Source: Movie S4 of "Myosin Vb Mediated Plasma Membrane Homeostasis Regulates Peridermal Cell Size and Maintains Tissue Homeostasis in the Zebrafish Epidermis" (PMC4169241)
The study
The authors ask what Myosin Vb, an actin-based motor that carries membrane cargo inside cells, does in the periderm, the outermost layer of the two-layered epidermis of zebrafish embryos. They compare wild type with embryos lacking its function, either mutants or morphants (embryos injected with a morpholino that knocks the gene down).

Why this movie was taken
It is live imaging of the periderm of a myosin Vb morphant; a separate movie shows wild type at the same stage. The claudin B promoter drives lynEGFP in peridermal cells. The lyn tag anchors EGFP in membranes, so green reports the plasma membrane and other labelled membranes inside cells. Single panel, confocal, dechorionated anaesthetised embryo in agarose. Filming starts at 18 hours post fertilisation and lasts 7 h, one frame per 6 min (70 frames). No clock or scale bar is visible in the supplied frames; the scale and the exact body region are not stated for this movie.

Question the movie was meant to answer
How do the labelled membranes of peridermal cells, at the cell borders and inside the cells, look over these hours when Myosin Vb is reduced?

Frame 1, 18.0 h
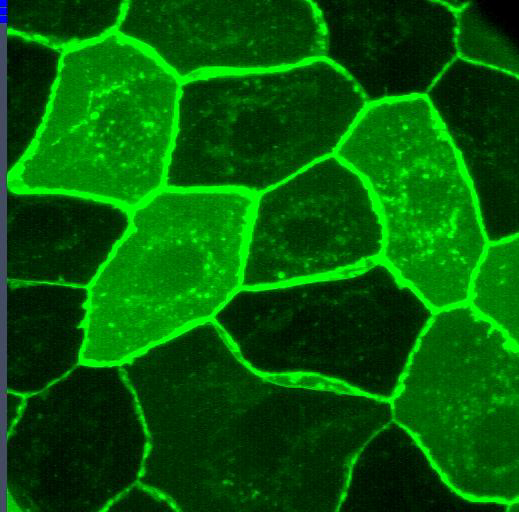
The periderm is a one-cell-thick sheet of flat, polygonal cells that seals the embryo from the water, lying over a basal epidermal layer that is not visible in this frame. Each cell must keep its surface area and junctions matched to its growth, so membrane taken in by endocytosis has to be returned or degraded while new membrane arrives from the Golgi. In other epithelia, Myosin Vb works with Rab11 on recycling endosomes, moving or tethering them along cortical actin near the plasma membrane. With less of it, cargo might stall inside the cell, and lynEGFP can show where membrane collects.

At 18 h the morphant sheet is intact: neighbours meet along continuous borders and at sharp vertices, with no gaps. Some borders split into two lines enclosing a thin strip, probably where cell edges overlap or the junction slopes through the optical section. Inside the cells, small membrane puncta and a few short strings lie around a dim central area, probably the nucleus. They are likely endosomes, Golgi or other transport carriers; lynEGFP cannot tell which. They stand out most in brightly expressing cells, so reporter level affects how many are seen. No large vesicles are evident, and this starting frame alone cannot show whether the punctate load is abnormal.

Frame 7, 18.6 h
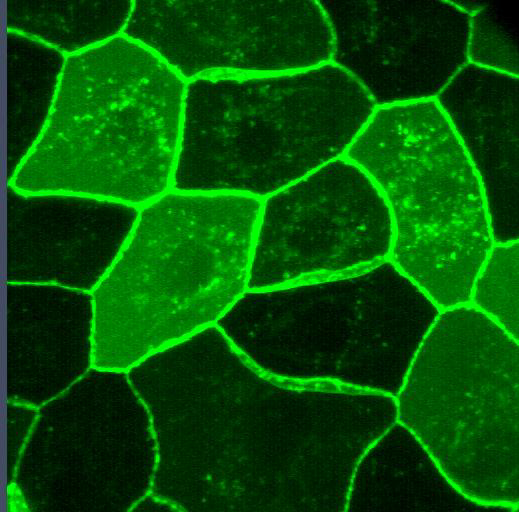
The peridermal cells keep redistributing their internal membrane while the sheet holds still: the same neighbours meet at the same vertices, but the puncta form a new pattern every few minutes. The linear strings in the bright cell adjoining the central one have given way to scattered dots, the central bright cell lines up puncta in a short row along one side of its nucleus, and the elongated bright cell holds clusters on both sides of its dim, probably nuclear, centre. The large dim cell showed a small lacy patch of membrane at 18.1–18.3 h that has since faded. Movement, fusion and fission could all produce this turnover, and 6 min sampling cannot follow single carriers. So reduced Myosin Vb has not frozen these compartments, probably because other motors, including microtubule motors, still move them. No large vesicles have appeared.

Cell edges have also become smoother. Small spikes along several borders at 18.0 h are largely gone, perhaps because edge protrusions withdrew or junctional tension rose, although a slight focus shift could contribute. Double-lined borders persist without gaps, which still fits sloping or overlapping edges.

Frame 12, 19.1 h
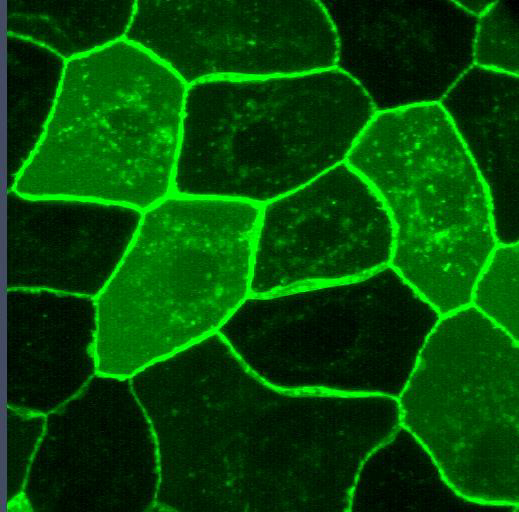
Peridermal cells are remodelling their contacts locally while keeping the same neighbours. The strips of membrane at several double-lined borders have narrowed. The two longest, above and below the central cells, are now mostly single lines, while the one between them narrows and partly splits again. Nothing separates, so the contacts are probably becoming steeper or less overlapped, although a small change in focal height could contribute.

At the same time, the contact between the central bright cell and its small dim neighbour thickened from about 18.9 h into a fringed patch, most prominent at 19.0 h and smaller but still present at 19.1 h. It probably marks a small protrusion or membrane fold, perhaps driven by local actin. Small bumps also appear on other edges, so the earlier smoothing was a fluctuation rather than lasting withdrawal or tightening.

Inside, puncta keep rearranging, many around the dim centres. No large vesicles have formed, so no progressive build-up is evident yet.

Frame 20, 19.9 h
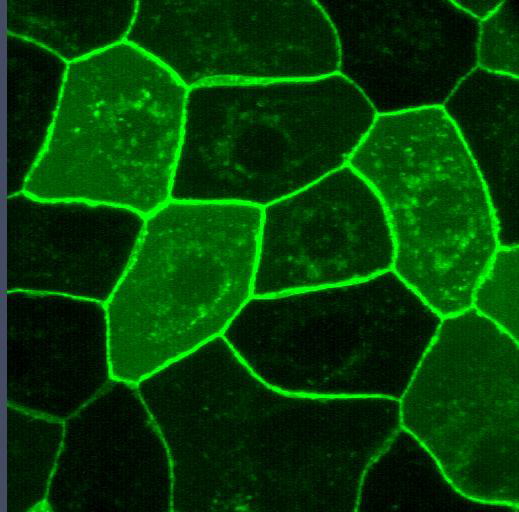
Peridermal cells are gathering their internal membrane beside their nuclei again. In the central bright cell, puncta that had spread out by 19.1 h collect on one side of the nucleus from about 19.5 h and form a curved row by 19.9 h, much like the row seen there at 18.6 h, so this is a recurring arrangement rather than a new one. Its dimmer neighbours and the elongated bright cell also show puncta around darker centres. Minus-end microtubule transport toward the cell centre could do this, and weaker tethering at cortical actin might favour it. A slightly deeper focal plane could also reveal the nuclei and their surroundings better. No large vesicles have formed, and these frames alone are not evidence of a block.

The sheet itself is deforming: the central cell's outer side and the vertices beyond it shift steadily inward while its opposite side barely moves, so the cell loses about 5% of its area in view without changing neighbours. Tissue growth or tension may be displacing it.

The fringed patch on the central cell's contact disappeared by 19.4 h, consistent with a transient protrusion. The uppermost double-lined border rewidened as lower ones narrowed, so overlap or slope is reversible.

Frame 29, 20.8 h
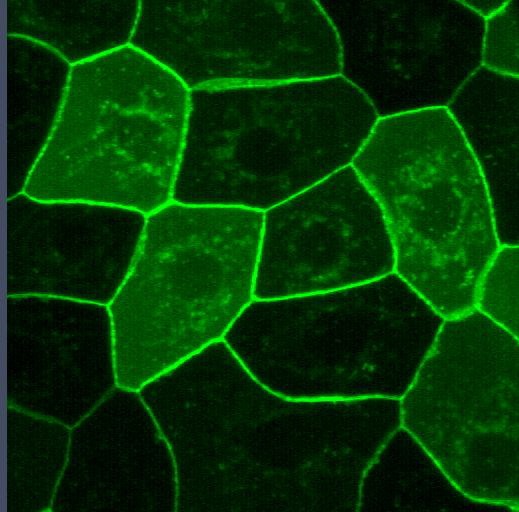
The peridermal cells now hold much of their internal membrane around their nuclei. In the central bright cell, the one-sided row of puncta had broken up by 20.4 h into a loose ring around a sharper nuclear outline, so its asymmetry was transient. The elongated cell and a dim neighbour show similar rings. Dynein-driven transport toward the cell centre would maintain this, but the clearer nuclei could also mean a slightly deeper focal plane.

In the bright cell adjoining the central one, separate dots persist until 20.6 h, then short branched strings appear at 20.8 h. These may be membrane tubules or Golgi ribbons, or puncta too closely spaced to resolve. Similar strings at 18.0 h did not last, so this is not yet a trend. No large vesicles have formed.

At the outer end of the elongated cell, contacts broaden from about 20.4 h, probably through new overlap or slope, while the uppermost wide border persists. No cell changes neighbours.

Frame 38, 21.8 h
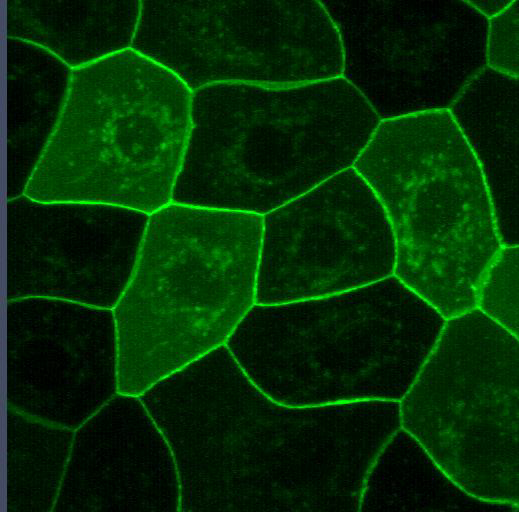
The bright cell adjoining the central one is now gathering its internal membrane more completely around its nucleus. Its branched strings had broken into dots by about 21.1 h beside an off-centre nucleus, puncta encircled that nucleus from about 21.2 h, and by 21.8 h they ring a sharp nuclear outline. The strings were again short-lived, so they probably reflect reversible tubulation or clustering of carriers. Meanwhile the central cell's ring becomes patchier, with clusters on two sides of a blurred nucleus, and its dim neighbour's ring fades. A uniform focus shift would not produce opposite changes, though a slight tilt of the sheet could. More likely, perinuclear membrane is a shared but fluctuating state, balancing inward and outward transport. The elongated cell keeps many separate puncta; none has grown into a large vesicle.

The uppermost wide contact has mostly narrowed to a line. At the elongated cell's outer end, one contact thins while the adjoining one stays broad and fringed, so overlap or slope is adjusted contact by contact, without neighbour exchange.

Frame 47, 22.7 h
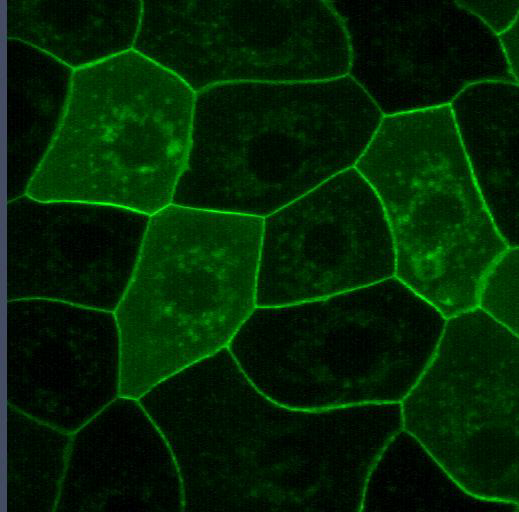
A patch of the periderm changes its force balance quickly. Between 22.1 and 22.3 h the long side of the elongated cell, facing away from the central cells, goes from bowed outward to straight, while the dim neighbour beyond it develops a rounded upper contact and their shared upper vertex barely moves. The junction farther out is displaced away, and the new shape then holds. The neighbour may have gained pressure, perhaps by rounding up, or cells outside the field may have shifted tension on it; nothing here separates these. Contacts stay sealed.

Inside, puncta are clumping more coarsely beside the nuclei of the elongated cell and the bright cell adjoining the central one. At 22.7 h the elongated cell shows a small ring of membrane around a darker centre near its nucleus, replacing clumps. It could be the first enlarged vesicle or merely clustered carriers, so its persistence matters. The central cell's perinuclear ring sharpened again, then loosened. Beneath these fluctuations its puncta near the nucleus now stand out about 1.6 times as strongly against the cytoplasm as at 18–19 h, while those near its borders do not, so membrane is slowly building up around the nucleus.

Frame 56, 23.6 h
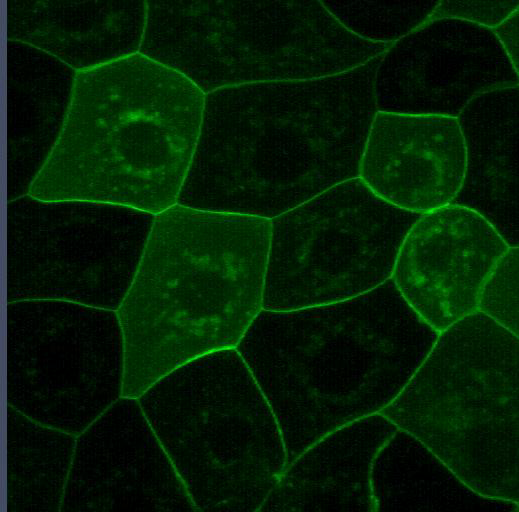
Peridermal cells are dividing. The elongated cell loses its clear nuclear outline by 22.9 h, its puncta scatter, and by 23.3 h a furrow has split it into two rounded daughters joined at a short bright contact. By 23.6 h, membrane again surrounds dim centres in both, probably re-formed nuclei. Endosomes and Golgi typically disperse or gather at spindle poles in mitosis, which could explain these shifts, including a brief crescent at the lower daughter's far end at 23.3 h.

The dim cell beyond its upper end has furrowed by 22.9 h, and the large dim cell below the central cell follows between 23.1 and 23.3 h, drawing neighbours' contacts into the cleft. The borders stay continuous, so furrow ingression proceeds despite reduced Myosin Vb; abscission cannot be judged.

The ring seen at 22.7 h was gone by 22.9 h, so it was not a lasting enlarged vesicle. The abrupt reshaping near 22.3 h was probably also a division, with its furrow outside the field.

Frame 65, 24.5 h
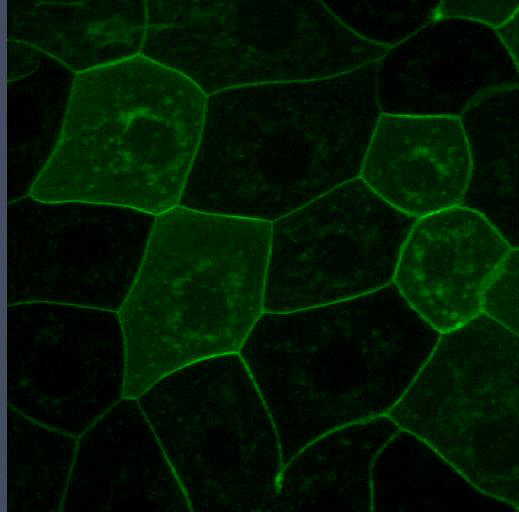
The new daughters are settling into the sheet as interphase-like cells. The short contact between the elongated cell's two daughters lengthens gradually and stays sealed, while their rounded outlines become more angular. Mitotic tension probably relaxes as the new junction expands. Their internal membrane differs: the upper daughter gathers puncta into an arc on one side of its nucleus, possibly a reassembling Golgi or recycling compartment, whereas the lower keeps many coarse clumps that become more scattered by 24.5 h. Unequal inheritance or different recovery could explain this. No large vesicle persists, and the lower daughter's outer contact widens into a band, probably more overlap or slope.

In the dim cell that divided below the centre, membrane at the cleft tip condenses into a bright knob, and until 24.4 h a faint border runs on from it between two daughters, each with its own dim, probably nuclear, centre. So a new contact has formed along the visible part of the cleft. At 24.5 h the knob draws out into a short stub and the faint border is no longer clear; abscission itself cannot be judged.

In the cells around the bright cell adjoining the central one, that bright cell keeps a crescent of membrane against its nucleus, and curved outlines appear across its neighbours' borders from about 24.0 h. They shift from frame to frame without disturbing those borders, so they probably belong to a labelled, moving cell at another depth rather than to surface folds; similar labelled cells cross beneath the borders in the wild-type movie.

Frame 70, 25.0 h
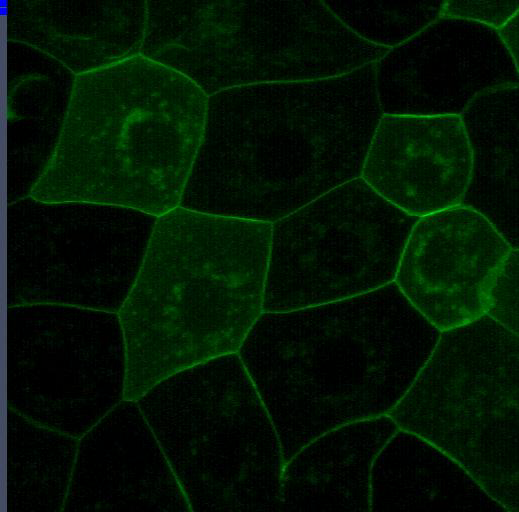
Both daughters of the elongated cell keep rebuilding their internal organisation, and the difference between them now looks more like timing. The lower daughter's scattered clumps gather from about 24.8 h into a loose ring around a clearer nucleus, while the upper daughter's arc breaks into separate clumps. Centrosome-directed transport after mitosis could gather this membrane, with fluctuations like those in undivided cells. The bright cell adjoining the central one keeps its crescent on one side of its nucleus, now a nearly continuous thick band, possibly Golgi or recycling endosomes.

The lower daughter's outer contact changes from a smooth band to a broad, ragged patch, probably actin-driven folding or overlap, and it stays sealed. The stub at the cleft tip dims and draws out into a faint thread, perhaps as its excess membrane spreads along a new border.

In the dark neighbour of that bright cell, a rimmed outline that had been advancing and changing shape since before 24.5 h becomes a hooked arc at 25.0 h. Its movement suggests a labelled cell at another depth rather than a giant compartment of the peridermal cell, though the final shape lasts only one frame. Otherwise no persistent large vesicle has formed. At the same stage the wild-type movie shows scattered dots and no comparable rings or crescents around nuclei, so this perinuclear build-up is probably abnormal, with the caution that wild-type cells there express less reporter.

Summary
The periderm is a sealed sheet of flat cells. Each cell balances membrane taken inside against membrane returned to its surface; in other epithelia, Myosin Vb supports the return with Rab11. In this morphant patch, lynEGFP marks continuous borders and many small internal compartments, probably endosomes and Golgi, from 18.0 h. These puncta rearrange between frames, so transport persists. Wide double borders at 18.0 h mostly narrow by 21.8 h, probably as contacts become less sloped or overlapped. Puncta already lie mostly near nuclei at the start. Their rows, rings and crescents fluctuate, but they grow coarser and stand out more: in the central cell, perinuclear puncta roughly double their contrast against the cytoplasm between 18–19 h and 24–25 h, while puncta near its borders rise much less. Between 22.8 and 23.3 h three cells furrow, including the bright elongated one. Furrows draw neighbouring borders inward without visible gaps, and the daughters become angular again by 25.0 h, with perinuclear puncta re-forming. One daughter's outer contact ends as a ragged patch. The signal falls more than fourfold overall, probably from bleaching.

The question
With reduced Myosin Vb, borders stay continuous, with changing folds or overlaps, while labelled membrane builds up around nuclei, clearest from 22.2 h onward. The wild-type movie of the same stage also has sealed borders, with spikier edges and wide overlaps, but its cells hold scattered dots and no comparable perinuclear rings. The difference therefore lies mainly inside the cells. It agrees with reports that perinuclear vesicles emerge at about 24 h in Myosin Vb-deficient periderm, and that mutants accumulate early, recycling and late endosomes there [PMC8496789]. Inward transport prevailing when peripheral tethering is weak could explain it; work in HeLa cells supports such a tethering role [PMC2533098]. No large vesicle persists; the hooked arc at 25.0 h follows an outline that had been moving for over half an hour, so it is probably another cell at a different depth. One embryo of each kind, dimmer wild-type cells and possible focus differences limit the comparison, and without compartment markers blocked recycling is not shown directly.

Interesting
1. Three cells in the patch, not all touching one another, divide within about half an hour, and an abrupt reshaping at 22.3 h may reflect another division. At least three cells also divide in the wild-type movie, spread over several hours, so division itself is normal here. Other work reports raised epidermal proliferation and smaller peridermal cells without Myosin Vb [PMC8496789], but these two movies cannot show a rate difference. The divisions are certain; coordination is a guess. Count divisions across many wild-type and morphant embryos, with a nuclear marker, and test the effect of laser-relaxed tension.

2. The elongated cell's daughters reorganise internal membrane differently: an arc forms early in the upper one, while a looser ring appears in the lower only after 24.8 h. Unequal inheritance or different recovery timing could explain it. The difference is clear, the cause unknown. Track Rab11, Golgi and centrosome markers through division.

3. The lower daughter's outer contact, already broad in its mother at 21.8 h, becomes ragged by 25.0 h. It may store excess membrane in folds or actin-driven protrusions. I am moderately sure that it is a real structure, because nearby borders stay thin. Wide, ragged overlaps also occur in wild type, so it need not be a Myosin Vb effect. Image z-stacks with an actin reporter and a mosaic label in one cell.

